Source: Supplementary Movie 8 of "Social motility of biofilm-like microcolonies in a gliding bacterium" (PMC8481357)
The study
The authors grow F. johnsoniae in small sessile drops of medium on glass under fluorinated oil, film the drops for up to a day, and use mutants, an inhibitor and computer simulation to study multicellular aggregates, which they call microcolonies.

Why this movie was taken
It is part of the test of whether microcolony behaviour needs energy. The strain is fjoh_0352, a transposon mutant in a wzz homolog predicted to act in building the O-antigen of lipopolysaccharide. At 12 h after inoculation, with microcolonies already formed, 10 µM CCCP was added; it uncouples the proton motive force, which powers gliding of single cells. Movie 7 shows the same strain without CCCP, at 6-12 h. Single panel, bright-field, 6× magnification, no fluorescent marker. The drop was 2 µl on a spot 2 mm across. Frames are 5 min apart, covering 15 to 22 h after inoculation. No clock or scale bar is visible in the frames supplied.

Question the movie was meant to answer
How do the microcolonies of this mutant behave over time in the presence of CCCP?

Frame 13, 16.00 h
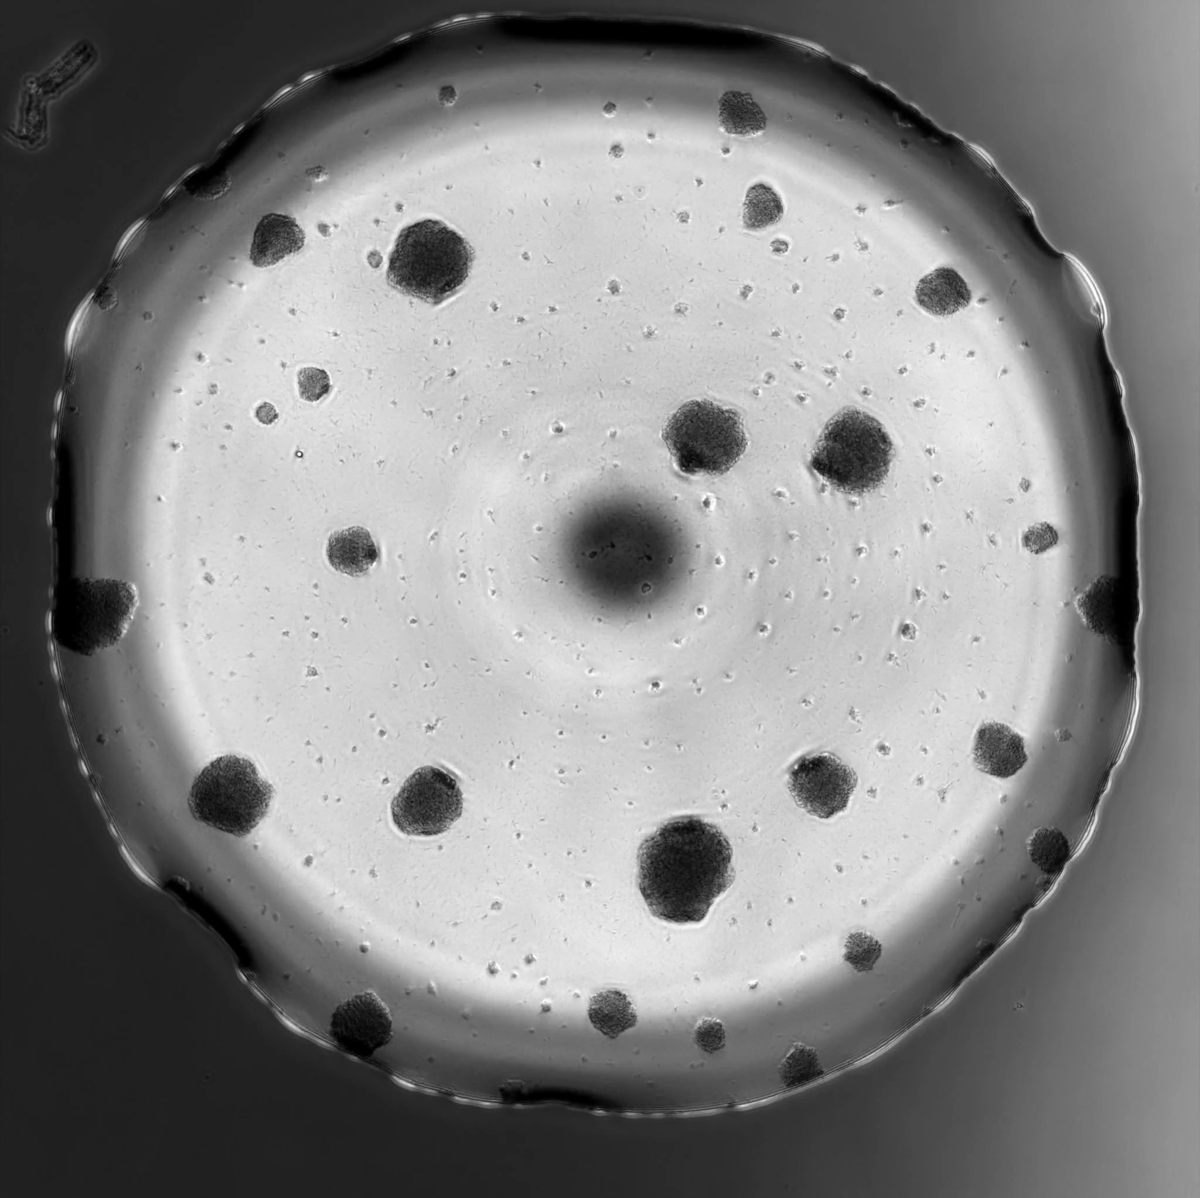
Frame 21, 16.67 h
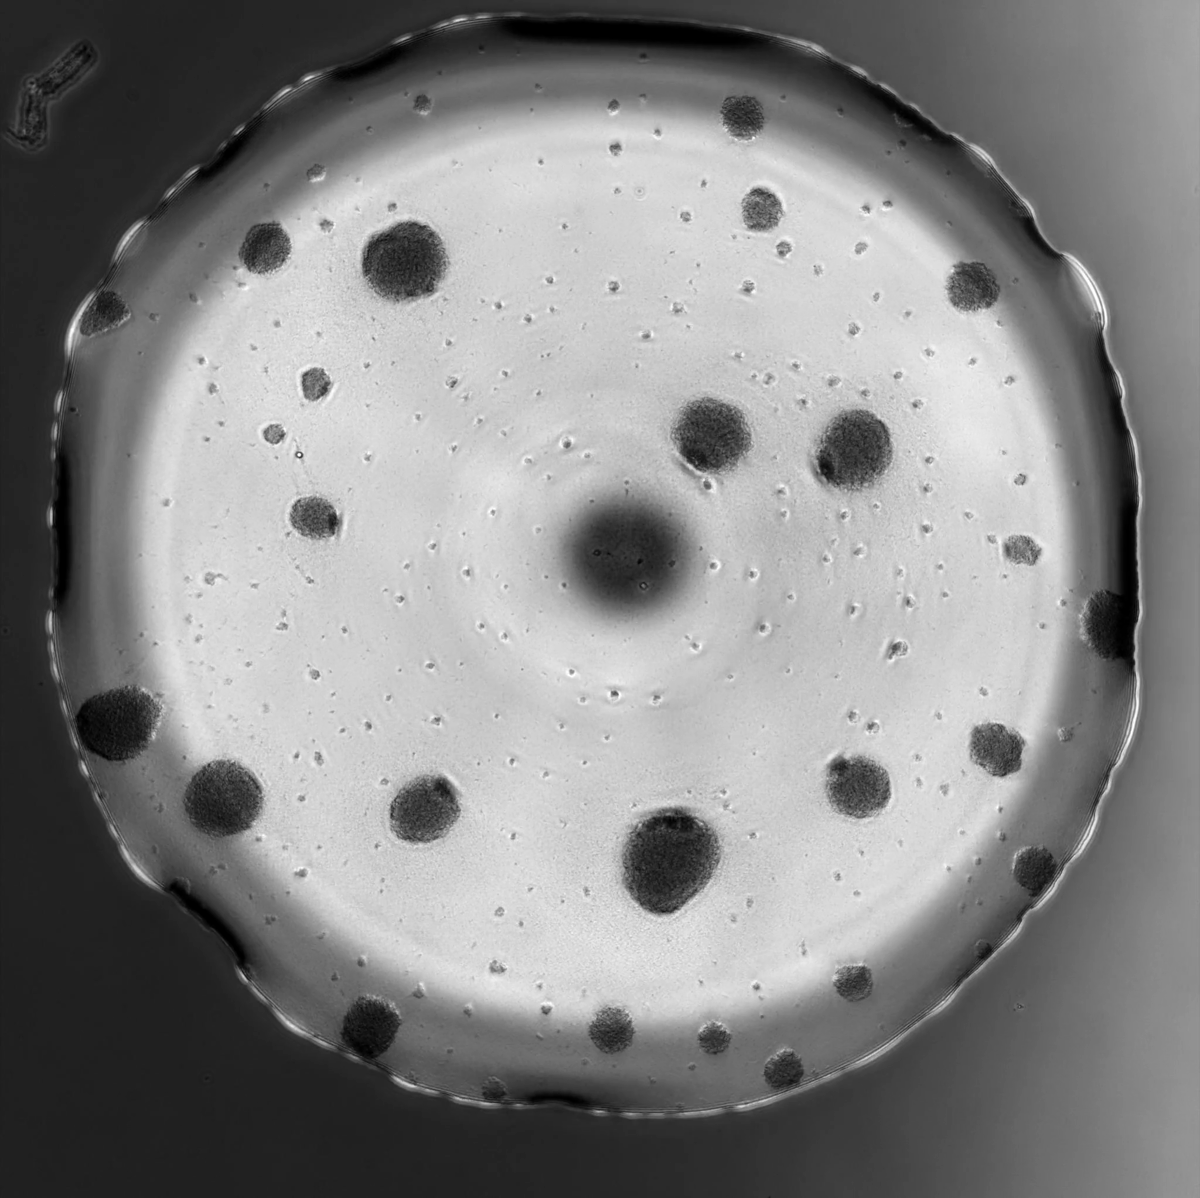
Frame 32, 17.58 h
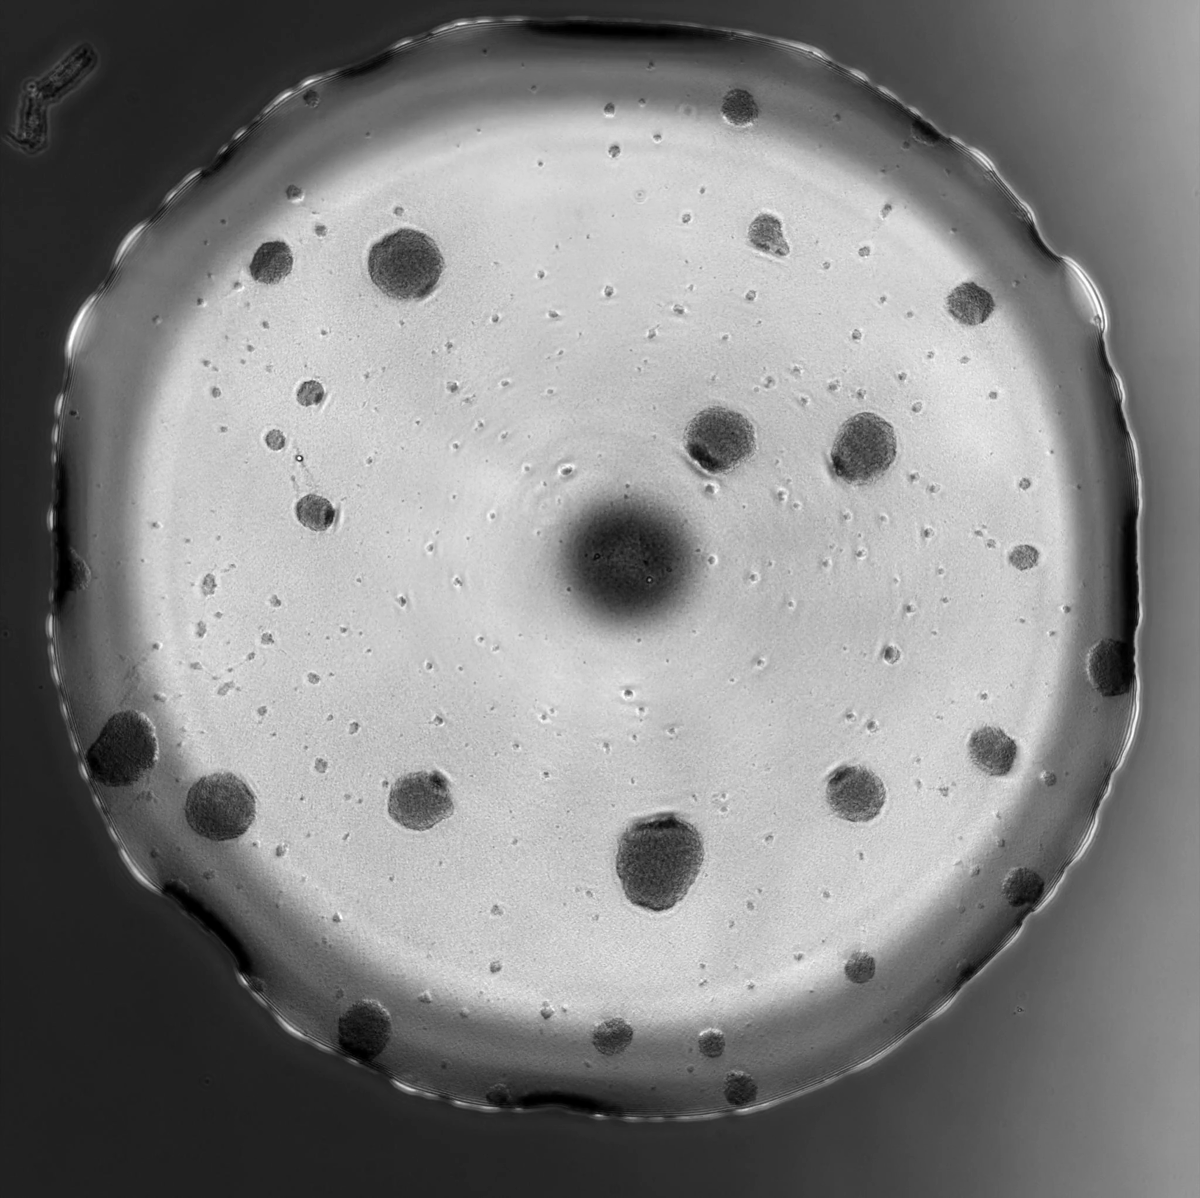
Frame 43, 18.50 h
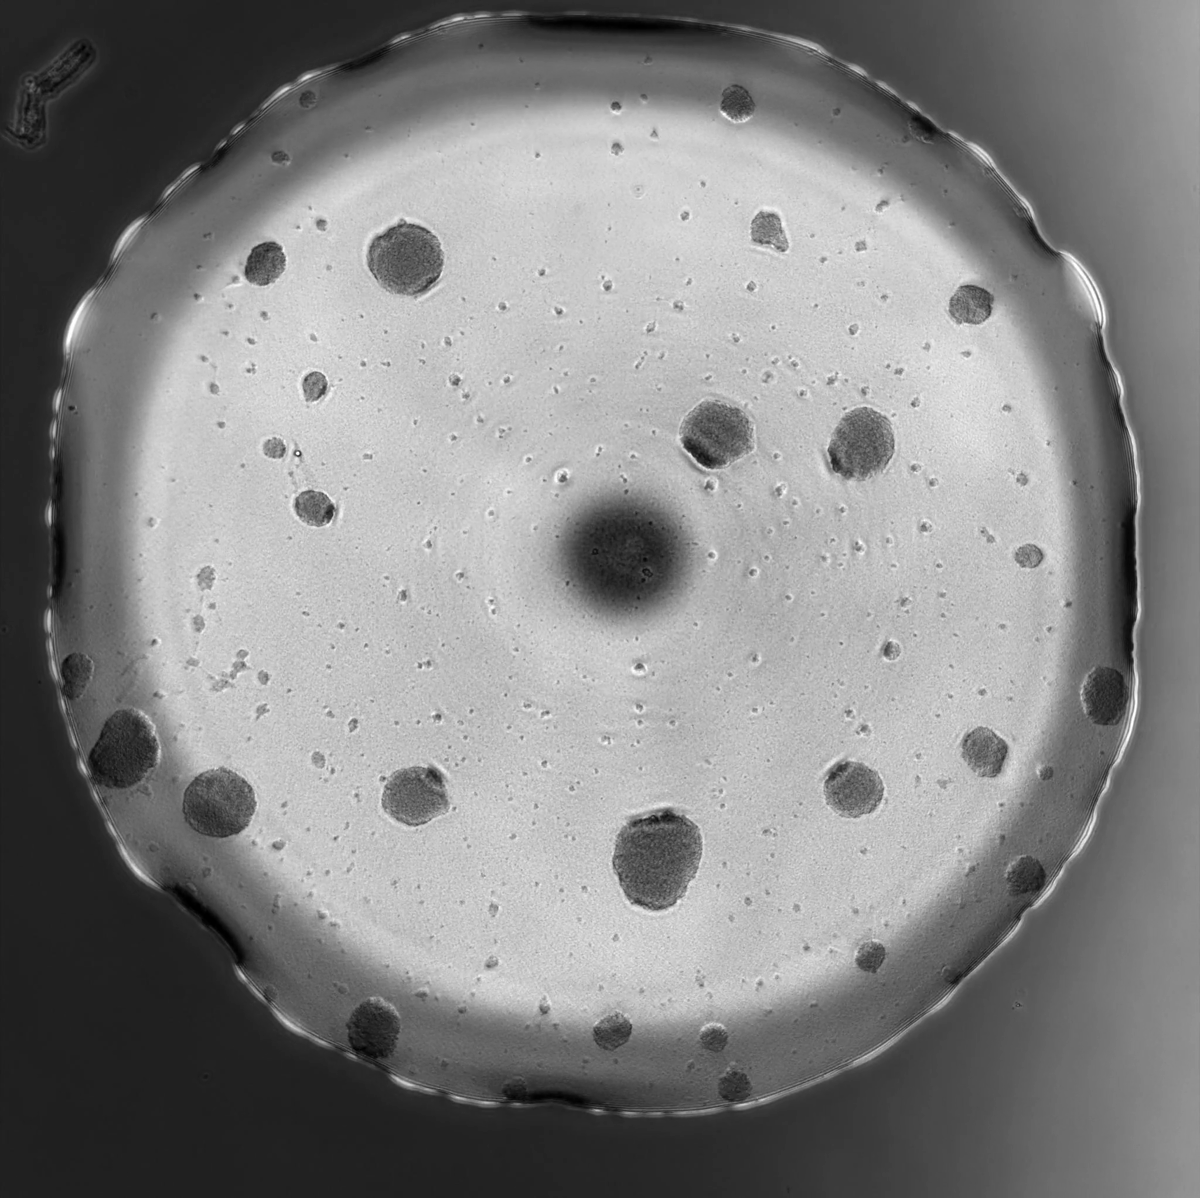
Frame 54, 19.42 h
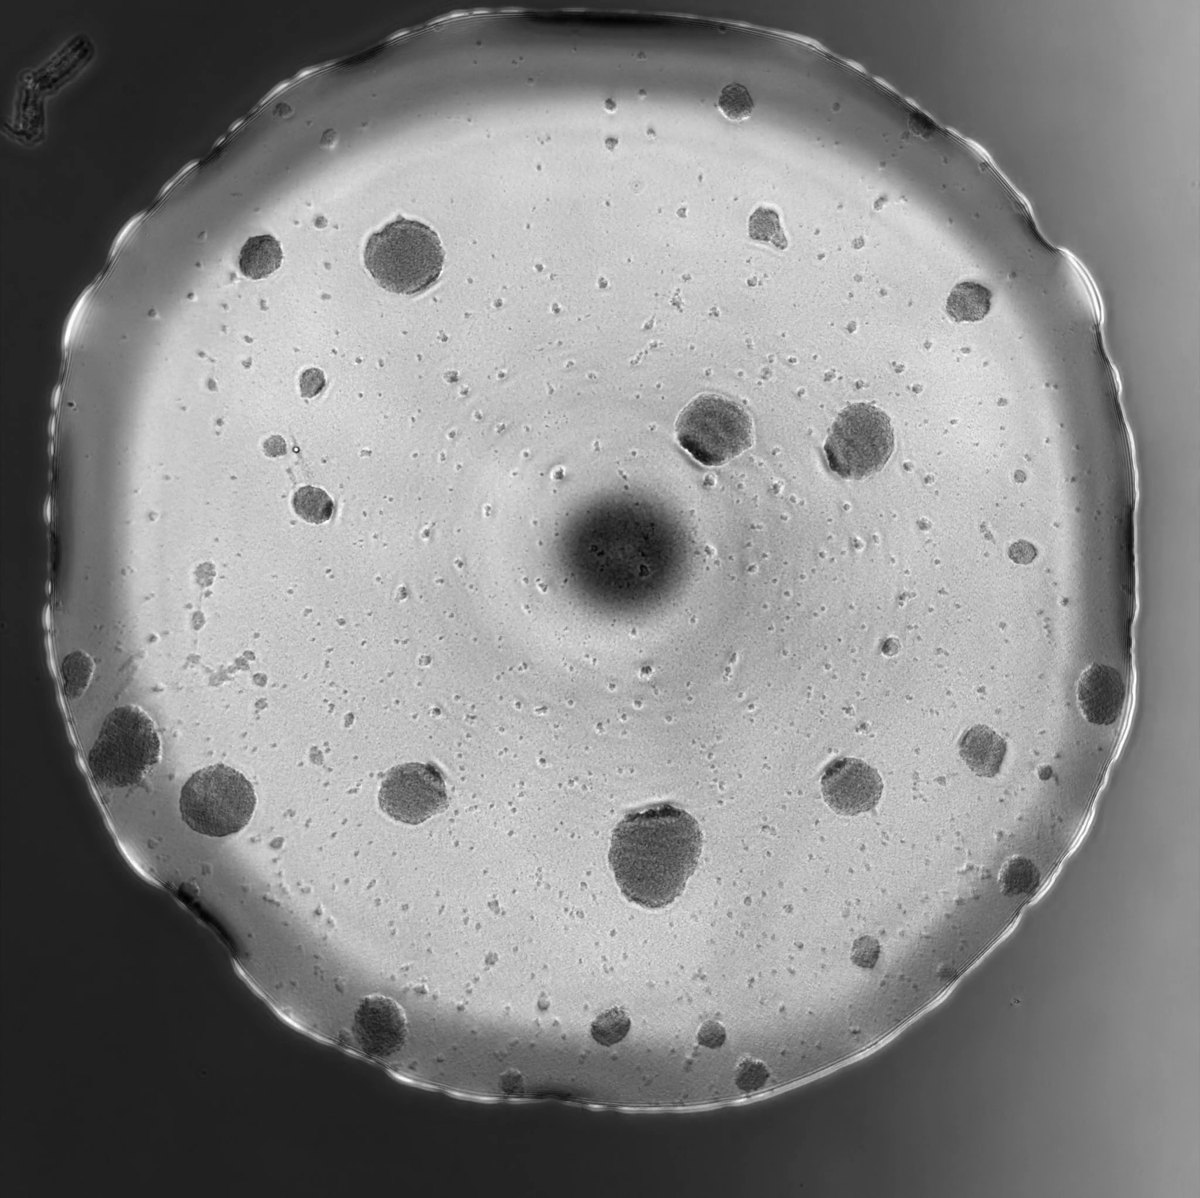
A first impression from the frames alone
Fast and slow rim travel on both arcs converges on the same side of the drop from the first hour. Seen: the merged edge body, the wedge-forming aggregate behind it and the microcolony on the opposite rim all slide along their own arcs toward the same end of the drop. Bodies nearest that end come in from either side with small reversals. The later creep and the later excess of loose cells favour the same end. The notes treated the opposite senses of circulation as evidence for gliding and suspected tilt only from 18.5 h. Taken together, the paths look like descent to one low point, or interface flow toward it. Inference: much of the fast rim travel under CCCP may be passive, with stick-slip release from the oil interface giving the bursts. Fast interior travel then becomes the cleaner evidence for residual motility. This changes how the energy question should be scored.

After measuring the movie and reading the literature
Edge aggregates slide after interior ones stop
In one drop of drug-treated gliding bacteria, three aggregates touching the edge made fast slides, all towards the bottom of the image, and one of them slid after the aggregates in the middle had almost stopped; whether gravity, the oil surface or remaining motility moved them was not tested.

This drop holds large aggregates of a gliding mutant after a proton uncoupler. The first reader saw edge aggregates sliding down both sides and suspected passive descent.

What is seen. In this one drop, 3 of 3 fast edge slides ran toward the image bottom: a merged left body, a right body and the later wedge-forming aggregate. Stage drift cannot give opposite circulation on two arcs. Across all edge bodies, 6 of 6 that moved at least 2° in the first hour went that way (exact p=0.03), but 6 of 7 counting one that first moved the other way into the merger, then 5 of 7, then 3 of 5 with the wedge, and an upper-left body later moved away. The bias is real but carried by few bodies.

The tests that would settle the cause, tilt reversal, beads and gliding-null aggregates, cannot be run here. The best available test is timing, and it is mixed. Early rim and interior bursts coincide, which suits residual motility. But in frames 30-36 the wedge covered about 450 um in 30 minutes while interior bodies moved at most 25 um/h, and the right body slid again. It and the left body were fast over the same stretch of edge, 1.5 hours apart. That supports a separate edge regime of sticking and slipping, and so part of the reader's inference.

A single low point is not shown. Bodies halt 70-75° short of the bottom. Interior drift is not significant: 11 of 16 down, 5 of 6 near the rim, 6 of 10 further in. In the untreated mutant (Movie 4) only 6 of 18 rim bodies went to the bottom at 8-11 h, then 6 of 9 converged lower left at 13-16 h. The apparent same drop before CCCP gave 5 of 7, not significant. Wild type with CCCP had no fast rim slides, which counts against a purely passive cause unless wild type grips better. Specks show no flow in frames 7-14 at the rim, but slight bottomward steps in frames 2-5; they may be stuck and flow at the oil surface is untested.

The paper's tracking circle omits the edge, it calls direction random, and it leaves a 'secondary mechanism' open; Figs 2 and 3 show no rim paths. A limited search found no report.

The modest lesson: edge mergers under CCCP should not be scored as motility without controls. Interior travel up to 0.16 um/s still shows incomplete inhibition without relying on the edge.

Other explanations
1. Residual gliding guided along the edge (40%). FOR: the early rim burst coincides with the interior burst (54, 97, 56 then 28, 10 um/h); this mutant stays partly motile under CCCP; only two directions exist on an arc, so 3 of 3 can be chance; Movie 4 rim direction is variable; WT rim static. AGAINST: the wedge's late fast slide with the interior halted. Within rival 1, an aggregate at the edge might get less CCCP or more oxygen; untested.
2. Tilt alone driving the whole drop (part of the 25% above; as a complete account <10%). AGAINST: no significant interior descent, stops partway, changed side in Movie 4. FOR: inner-rim bodies 5 of 6 downward, Movie 7 same sign, low-side excess of loose cells at the end.
3. Bulk near-glass flow (<5%). Specks near the rim: median tangential step 0.00 px/frame in frames 7-14, but +0.30 median, +0.20 mean toward bottom in frames 2-5; interior specks +0.24/+0.25 in frames 7-10 and +0.42 mean in frames 37-40. Matching is ~65-80%, unvalidated; specks may be stuck. A speck beside the wedge stays put. Flow at the oil interface is not tested.
4. Stage drift or splicing (<5%). Opposite circulation on the two arcs excludes drift; neighbouring specks stay put.

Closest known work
Nearest opened: PMC8481357 (source; passages): same aggregates, random direction, incomplete CCCP inhibition. Left as new: the edge bodies it excludes make fast one-way slides, at least one after the interior has stopped. PMC10936215 (opened in passages): zorb formation in colonisation mutants in the same system; nothing on edge transport in those passages. Abstract openings only: PMC8986121 (PMF powers single-cell gliding); PMC11858762 (Marangoni/buoyancy convection in evaporating drops), a general passive mechanism, no bacteria or oil. Limited search.

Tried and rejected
My first draft said rim and interior stop on one clock; the late wedge slide and the right body's second slide contradict that, and I withdrew it. Template tracking failed in the dark rim; one ridge follower lost the left body (replaced by); wedge segmentation failed (read by eye). Bottom-right pair identities may be swapped in a check. First sign-flip p=0.000 values were grid errors, replaced by exact tests; the p=0.29 at 16-17 h is from the approximate test. Checks returned nothing. A check hourly drifts after 18 h are common-mode stage residue. No interior outward drift. Speck flow is weak evidence (no validated positive control).

